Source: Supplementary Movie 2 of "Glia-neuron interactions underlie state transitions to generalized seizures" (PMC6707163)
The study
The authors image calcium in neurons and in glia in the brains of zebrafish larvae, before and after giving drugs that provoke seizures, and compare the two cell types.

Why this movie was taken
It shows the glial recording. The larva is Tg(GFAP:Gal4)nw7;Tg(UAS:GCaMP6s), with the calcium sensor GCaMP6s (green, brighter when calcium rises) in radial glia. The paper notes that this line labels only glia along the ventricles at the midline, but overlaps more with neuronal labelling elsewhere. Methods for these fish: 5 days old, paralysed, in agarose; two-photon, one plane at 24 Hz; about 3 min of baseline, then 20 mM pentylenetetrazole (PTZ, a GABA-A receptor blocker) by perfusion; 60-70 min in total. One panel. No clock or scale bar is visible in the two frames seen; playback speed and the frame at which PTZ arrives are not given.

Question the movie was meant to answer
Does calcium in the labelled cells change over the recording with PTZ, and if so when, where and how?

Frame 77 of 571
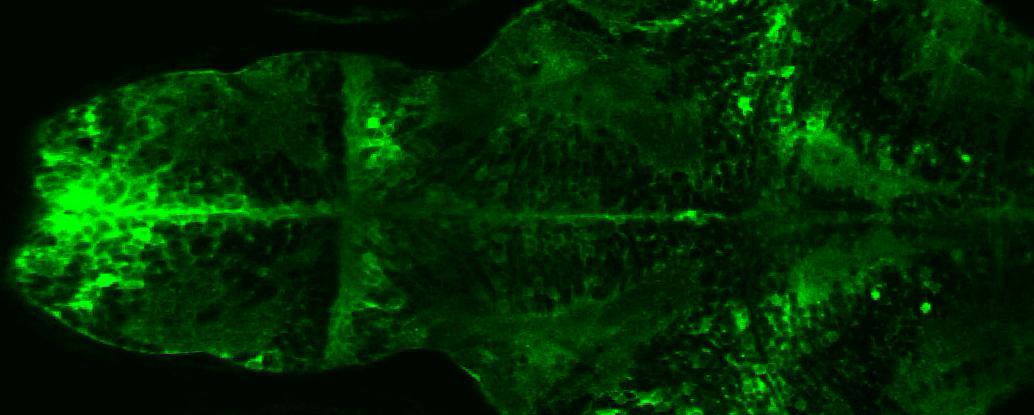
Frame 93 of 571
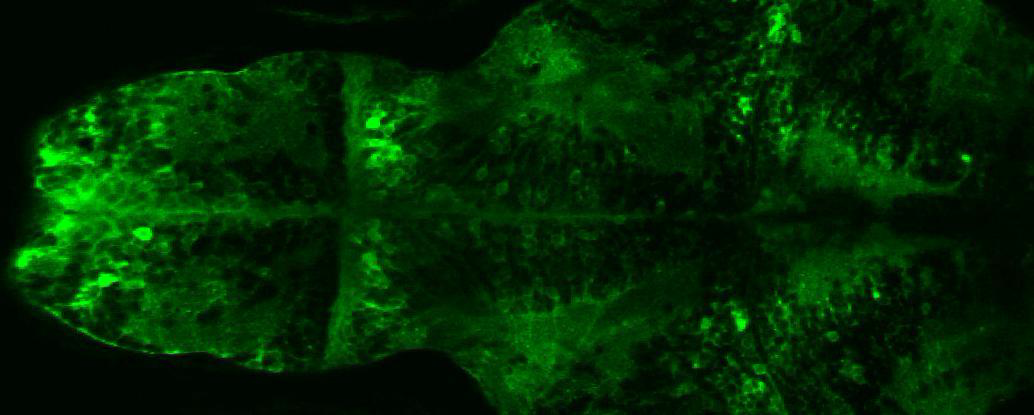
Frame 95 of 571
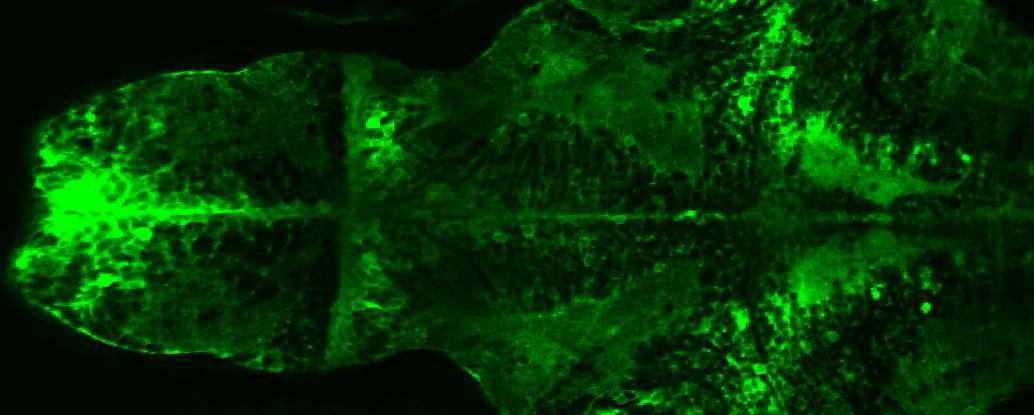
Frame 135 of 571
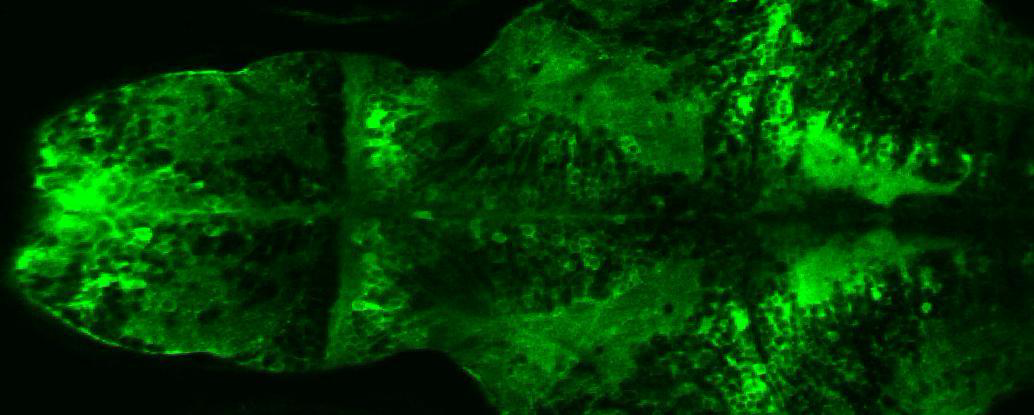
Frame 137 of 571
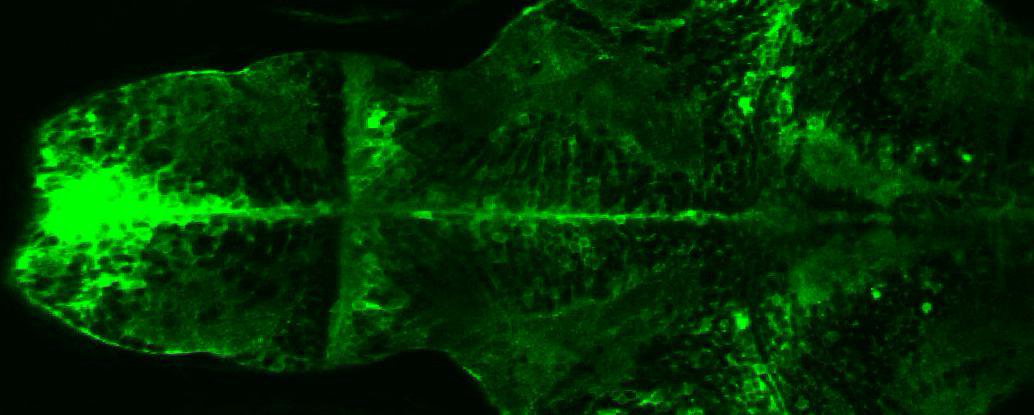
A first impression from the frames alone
Midline glia surge together along the brain axis, long before any generalised seizure. Six full glial surges (from 76, 95, 117, 136, 160 and 194) light the forebrain midline and the midbrain and hindbrain ventricular lines within about one to three frames. All precede the first generalised seizure at 222. Forebrain glia respond most although telencephalic neuropil takes no part in the bursts. Purely local potassium or glutamate explains that poorly. A broadcast signal is a good alternative: in other zebrafish work, noradrenergic hindbrain neurons raise calcium in radial astrocytes across the brain. Long-range axons or fast gap-junction spread remain possible. The surges suggest an engaged glial network in the pre-seizure state rather than a late consequence of seizures.

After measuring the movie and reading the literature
Hindbrain bursts precede brain-wide glial surges before seizures
In one fish, glia along the brain's midline surged together six times before the first drug-induced seizure, each time just after a burst of activity in the hindbrain and midbrain; the source paper already reports the basic pattern.

The first reader's observation holds: 6 of 6 midline glial surges are real and precede the first generalised seizure. They stand above nearly flat baselines, with constant background and almost no motion. Half-rises along the midline lie within about 1.2 frames of each other, with or without saturated pixels. A partial seventh surge occurs at 186.

The cause is untested. Nothing was blocked, no noradrenergic cell is visible, and the movie is subsampled from 24 Hz, so the proposed broadcast signal, fast gap-junction spread and long axons cannot be separated.

What is seen is that every surge follows a hindbrain, cerebellar and tectal burst by about 1.5 frames (6 of 6). In this fish, six large bursts gave six full surges, one intermediate burst a partial surge, and thirteen small bursts none. Lateral telencephalic neuropil rose only 2 to 5% at the burst and then fell in 6 of 6 full surges, although some values only reach the edge of the non-event range and the partial surge shows no fall. This line labels neurons and glia outside the midline, so calling that tissue neuronal is an inference.

Other fish support part of this. In Movie 1 the largest of nine hindbrain bursts was followed by a striking midline surge and an 18-20% telencephalic fall. In Movie 4 four distinct preictal surges all follow bursts. But two nearly equal bursts gave very different midline surges, forebrain glia rose well with weak bursts, and only the largest surge came with a slight telencephalic fall. Movie 3 has one weak midline event after a small tectal burst, with no fall. So neither a general size threshold nor a general forebrain dimming is supported.

A neuronal trigger with a long-range route remains the best reading. Purely local excitation explains the forebrain poorly, and a slow wave from one site fits poorly because the diencephalic midline rises after regions on both sides. Noradrenergic action through radial astroglia is known in larval zebrafish, but here it is only a candidate.

The main finding is in the source paper. It cites this movie for large synchronous preictal glial events over long distances, and shows them in Fig. 4b and Supp. Figs 5 and 7. Fig. 5e shows neurons first, then glia with reduced neural activity. I did not find the alignment with hindbrain burst size or the midline onset order. Those are modest additions, resting mainly on one fish.

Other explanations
1. Gap-junction network (authors' view; dye coupling, Fig. 4j). For: synchrony and coupling. A slow contiguous wave from one site fits poorly, since the diencephalic midline rises after regions on both sides, but the movie is subsampled from 24 Hz (probably 3-5 s per frame, inferred from figure time bars) and one plane is seen, so a fast or out-of-plane wave survives. About 25%.
2. Purely local potassium or glutamate. For: hindbrain midline closely follows hindbrain neuropil; some rostral telencephalic tissue brightens slightly at the burst; weak mainly-forebrain surges in Movie 4. Against: lateral telencephalic neuropil only +2 to +5%; the paper's iGluSnFR shows no preictal glutamate rise. About 15%.
3. Glia lead. Against: neuropil first in 6/6. About 3%.
4. Artefact. Against: flat background, no motion, opposite signs in adjacent regions, other fish. About 2%.
The Movie 2 telencephalic fall may be glial inhibition, direct noradrenergic inhibition or lost input; not separable.

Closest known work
PMC6707163 (source, opened): nearest; same surges, distance, telencephalic bias, neuron-first order. Left as new: regional alignment to hindbrain/tectal bursts, size dependence in one fish, midline onset order.
PMC12265949 (opened, passages): noradrenergic-astroglial excitation then inhibition in larval zebrafish; behaviour, not seizures; cites the source paper.
PMC12889612 (preprint, opened, passages): astrocyte calcium alters neurons brain-wide after futility; no seizures.
PMC9297858 (opened, passages): eaat2a mutants, glial bursts at seizures, late forebrain neurons; no hindbrain-to-forebrain-glia relation.
PMC8215280 (abstract opening only): reviews noradrenergic brain-wide astroglial calcium.
PMC10783638: could not be opened; untested.

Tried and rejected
Motion, gain and duplicate-frame artefacts. Saturation as the cause of the onset order (order kept after masking, a check, though little forebrain remains). Glia-first order. My first draft's general size threshold and general telencephalic fall: both weakened by Movies 3 and 4 and narrowed. My first statement that Movie 3 was uninformative: wrong, it has one weak midline event. Absolute frame time and whether Fig. 4b is this fish: not established. Noradrenergic cells: not identifiable.

